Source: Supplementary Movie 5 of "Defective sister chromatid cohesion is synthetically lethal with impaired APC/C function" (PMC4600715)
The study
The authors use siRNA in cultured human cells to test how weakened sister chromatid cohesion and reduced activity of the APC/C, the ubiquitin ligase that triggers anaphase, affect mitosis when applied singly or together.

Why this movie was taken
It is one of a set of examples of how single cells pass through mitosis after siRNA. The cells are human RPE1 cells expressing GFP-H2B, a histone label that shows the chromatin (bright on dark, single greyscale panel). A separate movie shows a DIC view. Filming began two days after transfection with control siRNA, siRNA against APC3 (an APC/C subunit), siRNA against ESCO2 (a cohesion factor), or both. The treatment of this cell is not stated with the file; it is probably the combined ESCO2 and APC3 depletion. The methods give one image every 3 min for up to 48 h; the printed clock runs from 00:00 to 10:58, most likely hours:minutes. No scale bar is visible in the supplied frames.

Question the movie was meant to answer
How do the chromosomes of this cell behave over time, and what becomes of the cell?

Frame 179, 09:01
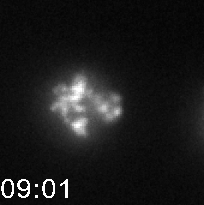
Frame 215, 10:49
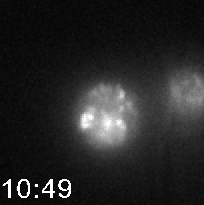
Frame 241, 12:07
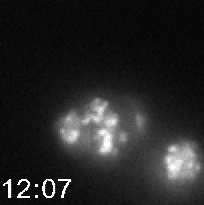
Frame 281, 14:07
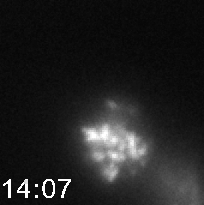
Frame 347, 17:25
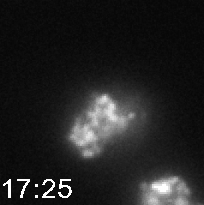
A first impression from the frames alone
A near-full-length bar re-forms hours after scattering, and its later version looks smaller with more outliers. Seen: about eight hours after the first escape the chromosomes form a narrow bar (frame 199, 10:01) about as long as the original plate (frame 20), with only small groups on either side. A strong bar recurs at 13:55 (frame 278). By 17:55 (frame 357) the bar is visibly shorter and many more small bodies lie on both sides. Inference: either many sister pairs kept cohesion for hours and were lost gradually, or single chromatids attached to both poles can align. The fraction of H2B left in the bar could act as a clock of cohesion loss within one cell. The notes mention the bars' recurrence and decline, but not this measurable shift between bar and outliers.

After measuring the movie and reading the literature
Arrested cell briefly shows its chromosome plate again
In one human cell stuck in division, a full-length chromosome plate was seen again about eight hours after the chromosomes began to scatter; later bars were weaker, but turning of the spindle can hide such bars, so their size cannot be read as a clock of lost cohesion.

The tests that would settle the cause, namely 3D tilt, spindle poles and centromere pairing, cannot be run on this flat H2B movie of one cell. What follows separates what is seen from what is untested.

In this arrested RPE1 cell, apparently the siESCO2+siAPC3 cell of Fig. 6a, the chromosomes form a tight plate and disperse soon after two hours. At 09:49-10:19 a narrow bar returns. In six of six kept frames it holds 58-69% of H2B in a fixed strip, against 69-74% in the first plate, and in five of six it is as long (51-57 against 50-55 px). In the preceding seven hours 0 of 70 frames reach 58%. A second, oblique bar near 14 h holds 58-60%. This part of the reader's observation stands.

The decline does not stand firmly. The 18-h bar is one kept frame at 39%; its neighbours match a scattered cell cut at random (32-42%), and half an hour earlier the chromatin spans 57-59 px. Peak values fall between 9 and 26 h (p=0.008), but that window was chosen afterwards; over the arrest p is 0.16-0.20.

Viewpoint is a serious confound. The 10-h bar becomes a compact disc in 12 minutes. In Movie 3, one control cell, a plate turning into a rosette lowers the same measure from 0.64 to about 0.4, yet the cell then makes an anaphase. A low bar fraction therefore need not mean lost cohesion.

One measurement went against my first reading that rotation explains most of it: at 4.5-9.2 h, 40 of 47 frames are wider than the plate is long. A lone plate seen face-on is excluded there. A tilted plate accompanied by polar groups would still fit, as would real dispersal. I have raised true re-congression to about 30% and lowered the mixed reading, a persistent equatorial group plus polar groups on a turning spindle, to about 50%. Separate clumps at 09:07-09:19 do seem to gather into the bar.

Whether the bar consists of paired sisters or doubly attached single chromatids is untested. Published fixed cells show pairs at the equator and singles away from it, with spindle rotation and increasing loss (PMC3149067). The source prints the 9:54 bar without comment in the passages read, and models progressive pair loss. What remains new is modest: a measured full-length plate visible again about eight hours after scattering, in one cell. The proposed cohesion clock is not established.

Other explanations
1. True dispersal, then re-congression at about 10 h (about 30%). For: 0 of 70 earlier frames bar-like, 40 of 47 wider than a plate, clumps gathering over about 40 min. Against: a tilted plate plus polar groups would also look wide; no pole or kinetochore label. Seen in one event.
2. Unpaired chromatids attached to both poles align in a pseudo-plate (about 10%). For: single chromatids occur in scattered cells. Against: length and few outliers fit a mostly paired set more simply; H2B cannot tell pairs from singles. Untested.
3. Steady cohesion loss read directly from bar fraction (about 5%). For: the 9-26 h trend, p=0.008. Against: p=0.16-0.20 over the arrest, non-monotonic (median 0.41 at 5-9 h, then 0.69), and tilt alone can produce the fall.
4. Rotation of an intact plate with no scattering, or focus or display artefact (about 5%). Against: a check widths, visible polar groups, similar sharpness at 5-18 h (0.039-0.043), and six successive kept frames of the 10-h bar.

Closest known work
PMC3149067 (passages opened) is nearest: scattering in extended metaphase arrest, also in RPE1, with partial cohesion loss, paired sisters at the equator, single chromatids off it, increasing loss, spindle rotation and long arrest. Left as new: a measured, full-length plate visible again about eight hours after scattering, in one cell; not reported in the passages I read.
PMC3492190 (passages opened): APC/C inhibition, few then many chromosomes leave the plate, many hours of arrest, death. No plate recurrence in passages read.
PMC6168270 (passages opened): fly cohesin decay; centromeres oscillate across the plate, isolated chromatids cycle attachment; a 20-min experiment in the passage read.
PMC5732777 (passages opened): chromatid scattering after PARP inhibition; no recurrence in passages read.

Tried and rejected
Bar fraction as a clock: significant only in windows chosen after the fact. Automatic peaks as bars: values to 0.55 include non-bars. Frame 357 as a clear small plate: neighbours equal the disc null. Lone plate seen face-on throughout 4.5-9.2 h: rejected in 40 of 47 frames. DIC as a tilt readout: round to oval outline, no spindle axis seen. Early bar near 03:45: broad clump.

